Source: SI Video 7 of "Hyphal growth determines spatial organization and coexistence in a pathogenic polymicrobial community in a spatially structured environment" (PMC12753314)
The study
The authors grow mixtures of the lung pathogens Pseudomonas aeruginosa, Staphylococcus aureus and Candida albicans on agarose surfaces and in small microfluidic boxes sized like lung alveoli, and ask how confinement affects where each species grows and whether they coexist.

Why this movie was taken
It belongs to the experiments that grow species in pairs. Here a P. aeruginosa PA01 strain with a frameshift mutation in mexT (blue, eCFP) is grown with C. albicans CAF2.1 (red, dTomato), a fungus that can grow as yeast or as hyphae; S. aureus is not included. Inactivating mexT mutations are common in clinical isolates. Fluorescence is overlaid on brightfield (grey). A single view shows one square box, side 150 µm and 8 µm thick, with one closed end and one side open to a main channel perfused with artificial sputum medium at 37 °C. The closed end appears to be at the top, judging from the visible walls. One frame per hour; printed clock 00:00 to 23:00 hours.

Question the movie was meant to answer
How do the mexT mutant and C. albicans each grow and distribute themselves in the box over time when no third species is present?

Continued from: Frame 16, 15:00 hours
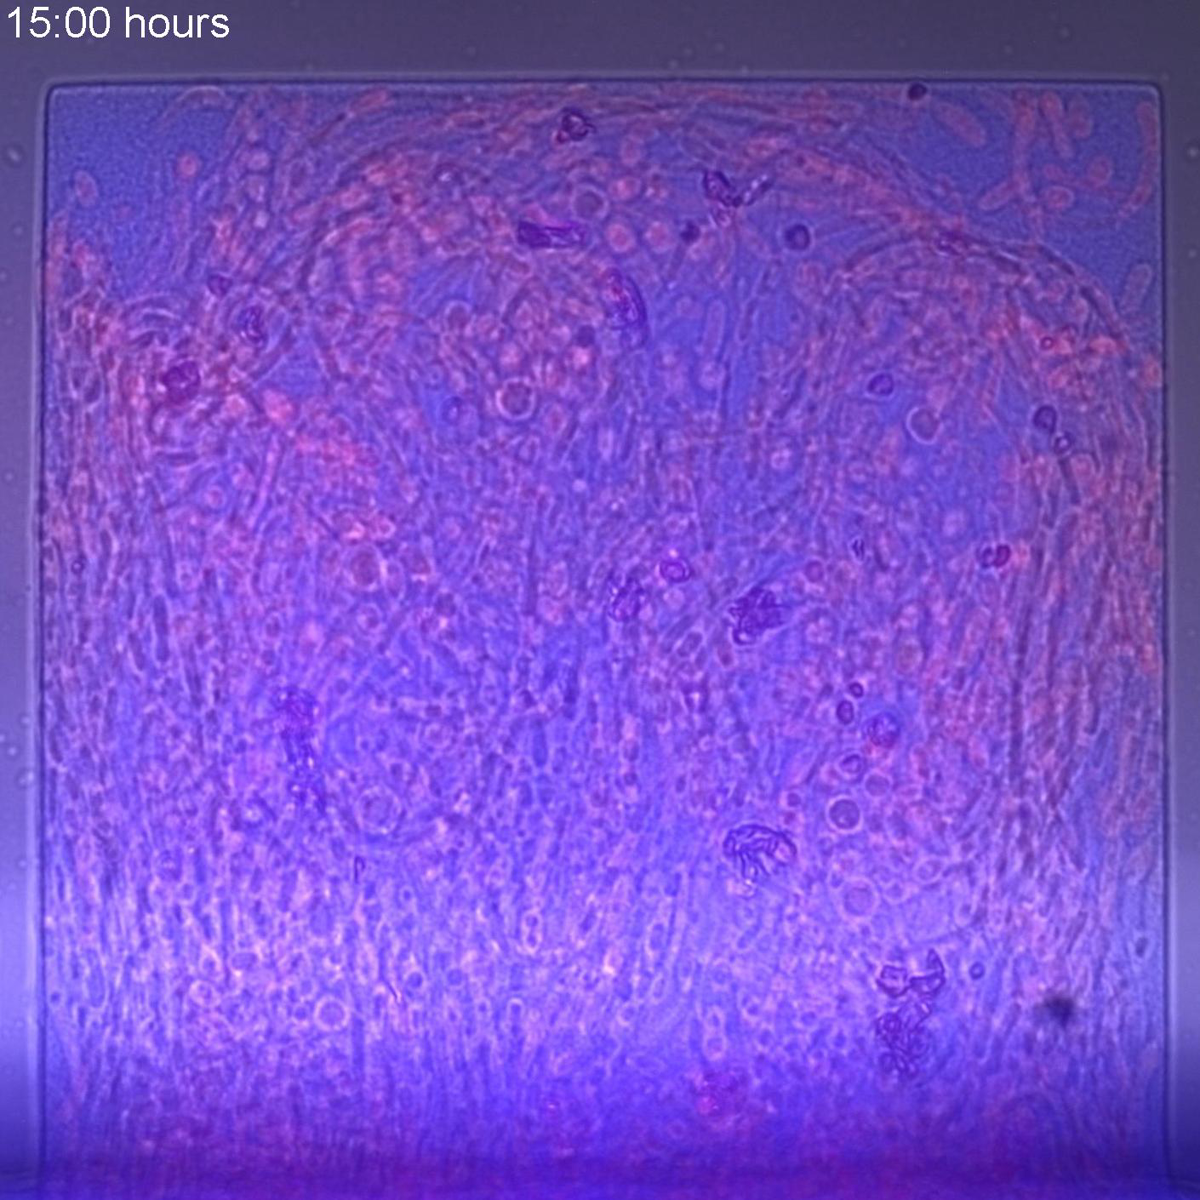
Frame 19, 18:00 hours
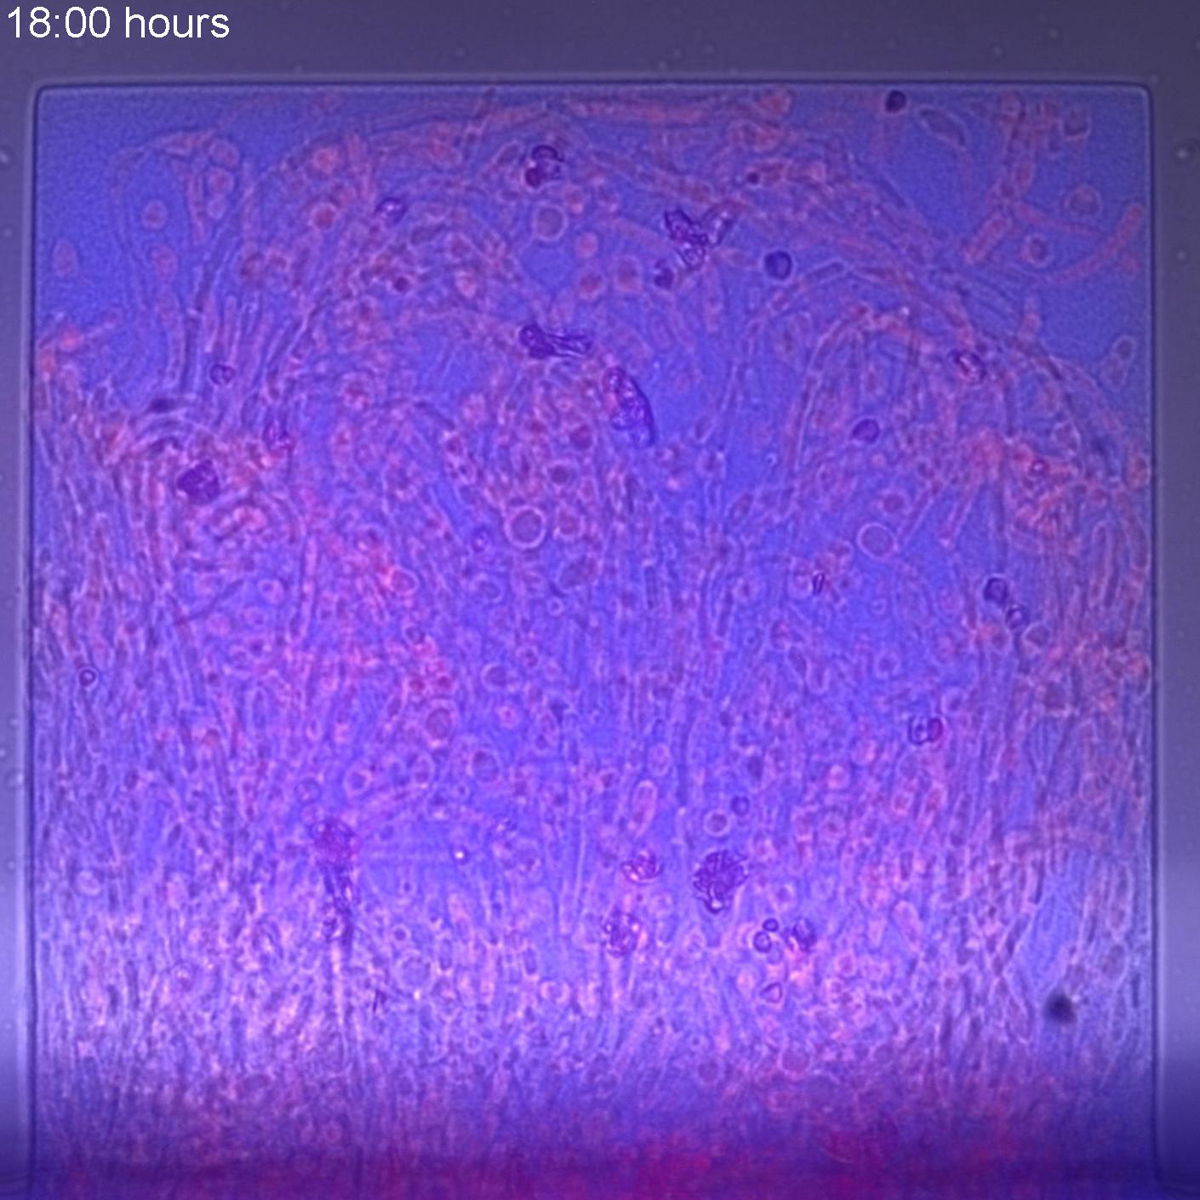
P. aeruginosa now expands from within the mat as well as behind it, pulling the fungal mesh apart. In the middle, embedded clusters move at about 2 µm per hour by the end wall, 4–5 in the inner third and 11–18 farther out, so the centre stretches along its length. Rods dividing between hyphae probably add this volume, equivalent to a doubling every three to five hours centrally, though drag from the channel could stretch the mat too.

Both side-wall bundles lag behind the centre, at about 5 µm per hour on one side and 7–8 on the other, and hardly stretch. On the slower side the pocket deepens from about 18 to 33 µm, almost exactly as far as its bundle slides; the opposite pocket reaches about 50 µm. Corner expansion can therefore account for the sides, but not for the centre. Finely striped rods also widen a lens-shaped gap among side-wall hyphae near the opening.

C. albicans is diluted but still holds the end wall, and a corner filament seems to lengthen. Some corner cells lose dTomato, from death or reduced reporter expression. At the mouth, eCFP falls sharply between 15 and 16 hours together with the glow beyond the walls, so bacteria in or near the channel probably washed away; dTomato there rises only slightly and is partly unmasked.

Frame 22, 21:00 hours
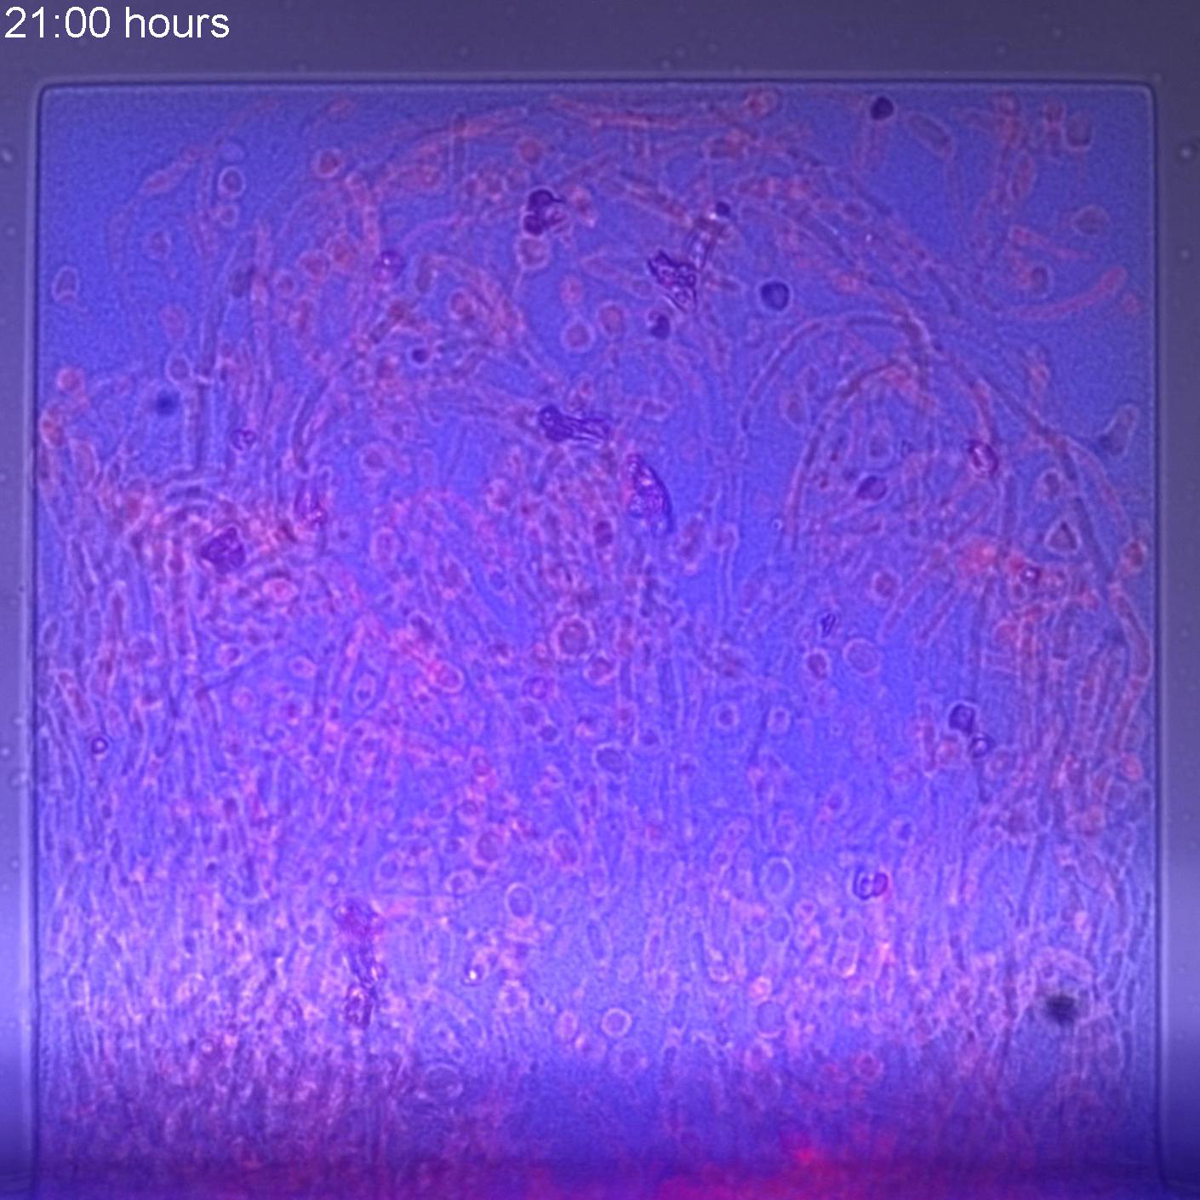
P. aeruginosa keeps displacing the fungal mat, but deep expansion has slowed. Embedded clusters still move about 2 µm per hour near the end wall, but only 3–5 in the inner third and 4–6 in the mid-centre. That gradient corresponds to a volume doubling of roughly 8–14 hours, so the faster stretching before 18 hours was not sustained. Nutrient or oxygen limitation probably slows the rods, although easier sliding could change the pattern too.

Near the mouth, the community sheds unevenly. One large cluster moves about 25 µm in the first hour and is gone by 20 hours, while a neighbour creeps out at 6–8 µm per hour. Flow probably tears away weakly held pieces.

Packed rods deepen one corner pocket from about 33 to 43 µm and the other from about 50 to 63 µm, and widen gaps between bowed hyphae. C. albicans persists as arches along the end wall and as side-wall bundles, without clearly recolonizing the pockets. Isolated corner cells often keep their outlines but have weak dTomato. The fading extends to the brightest fungal cells along the end wall, while the better-supplied side bundles keep their signal, so low oxygen or nutrients, or declining viability, could explain it.

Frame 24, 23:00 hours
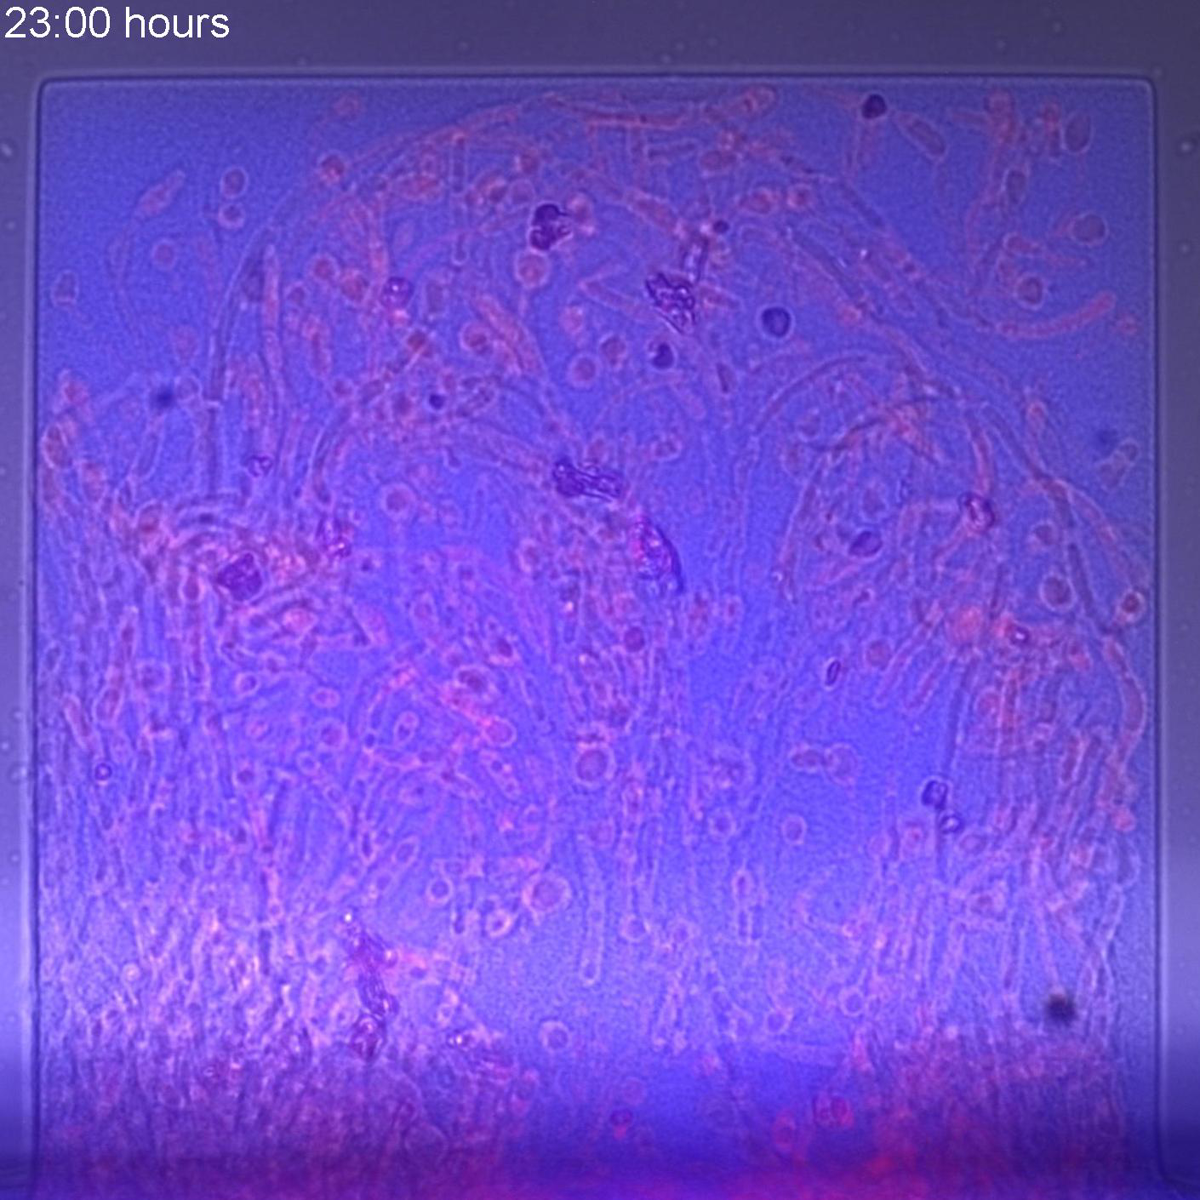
P. aeruginosa is turning the packed box into an uneven conveyor. Centrally, the fungal mat moves 1–2 µm per hour near the end wall, about 4–5 in the inner third and 4–8 at mid-depth. A cluster closer to the mouth accelerates from about 10 to 21 µm per hour. Deep stretching remains slow, while stretching toward the opening is steeper. Rods nearer fresh medium may divide faster, or flow may pull on the mat; this motion cannot separate the two.

C. albicans moves least along one side, where the whole bundle slides at only 2–3 µm per hour, at the same speed from its inner end to the mouth. It is therefore not fixed to the wall; interlocked hyphae probably hold it together, friction may slow it, and little growth inside it or in the corner behind drives it. Packed rods meanwhile widen lanes between centrally aligned hyphae.

The corner pocket behind this slow bundle barely changes, at about 44 µm deep, but the opposite one still grows from about 63 to 70 µm. By the end, neither species has excluded the other: P. aeruginosa fills pockets and lanes, while C. albicans persists as end-wall arches, side bundles and a dTomato-rich mouth. Fungal displacement is clear, but killing is not.

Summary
Two growth strategies share a dead-end chamber: C. albicans fills space with branching, tip-growing hyphae, while P. aeruginosa divides in the gaps, and surplus biomass can leave only through the mouth. At 0 hours C. albicans is sparse yeast. Retained cells germinate within an hour, and their hyphae extend at about 20 µm per hour, branch, line the side walls and close the central gap by 7–9 hours. P. aeruginosa multiplies from few rods, first showing clear eCFP in sheltered spaces at the closed end, then throughout the mat by 9–12 hours. Net expansion is slow at 9–12 hours, then jumps at 13–14 hours, when the side-wall bundles slide outward as blocks and packed rods fill the closed corners behind them. At 15–18 hours rods also spread the central mesh from within. Deep expansion slows after 18 hours, while material near the mouth sheds unevenly. At 23 hours the species still coexist: rods occupy corners, about 44 and 70 µm deep, and central lanes, while C. albicans holds end-wall arches, side bundles and the mouth.

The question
The movie answers the distribution question clearly for this box, and the growth question only partly. C. albicans spreads first (1–9 hours; see 06:00), then the mexT mutant fills the mesh (12:00) and takes the closed corners and central lanes (18:00, 23:00), without eliminating the fungus. Growth rates are less certain: hyphae hide rods, glow from the channel inflates eCFP near the mouth, and movement mixes division, drag and shedding. Whether coexistence is stable is unknown, since the fungal mat is still being displaced at 23 hours. Companion boxes help only partly. No comparable corner pockets open by 19 hours with C. albicans plus S. aureus, or with all three species and the mutant. With wild-type P. aeruginosa the fungus dominates by 21 hours, though that box began with only two visible yeast. Differences in starting numbers mean that these single boxes cannot show what the mutation or the missing species changes.

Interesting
1. P. aeruginosa opens pockets behind the fungus from 13 hours, and the side-wall bundles slide outward at nearly one speed from corner to mouth. The displacement is certain; whether bacterial division wedges the mat out, or flow pulls it and rods fill in, is not. Blocking bacterial division locally, or varying flow, would separate growth pressure from drag.

2. C. albicans shows rounded or swollen forms from about 10–12 hours, prominent at 18:00 and 23:00. They could be budding yeast, wall-stressed cells, chlamydospore-like cells or hyphae seen end-on. The shapes are clear, their identity is not. Chitin staining, confocal stacks and fungus-only boxes would help.

3. C. albicans at the closed end loses dTomato gradually from about 14–15 hours, including corner cells that keep their outlines, while one side bundle examined stays bright. The cells may be dying, perhaps from bacterial products, or short of oxygen or nutrients and making less reporter. Confidence in death is low. A membrane-integrity dye, an oxygen sensor and regrowth in fresh medium would distinguish these.

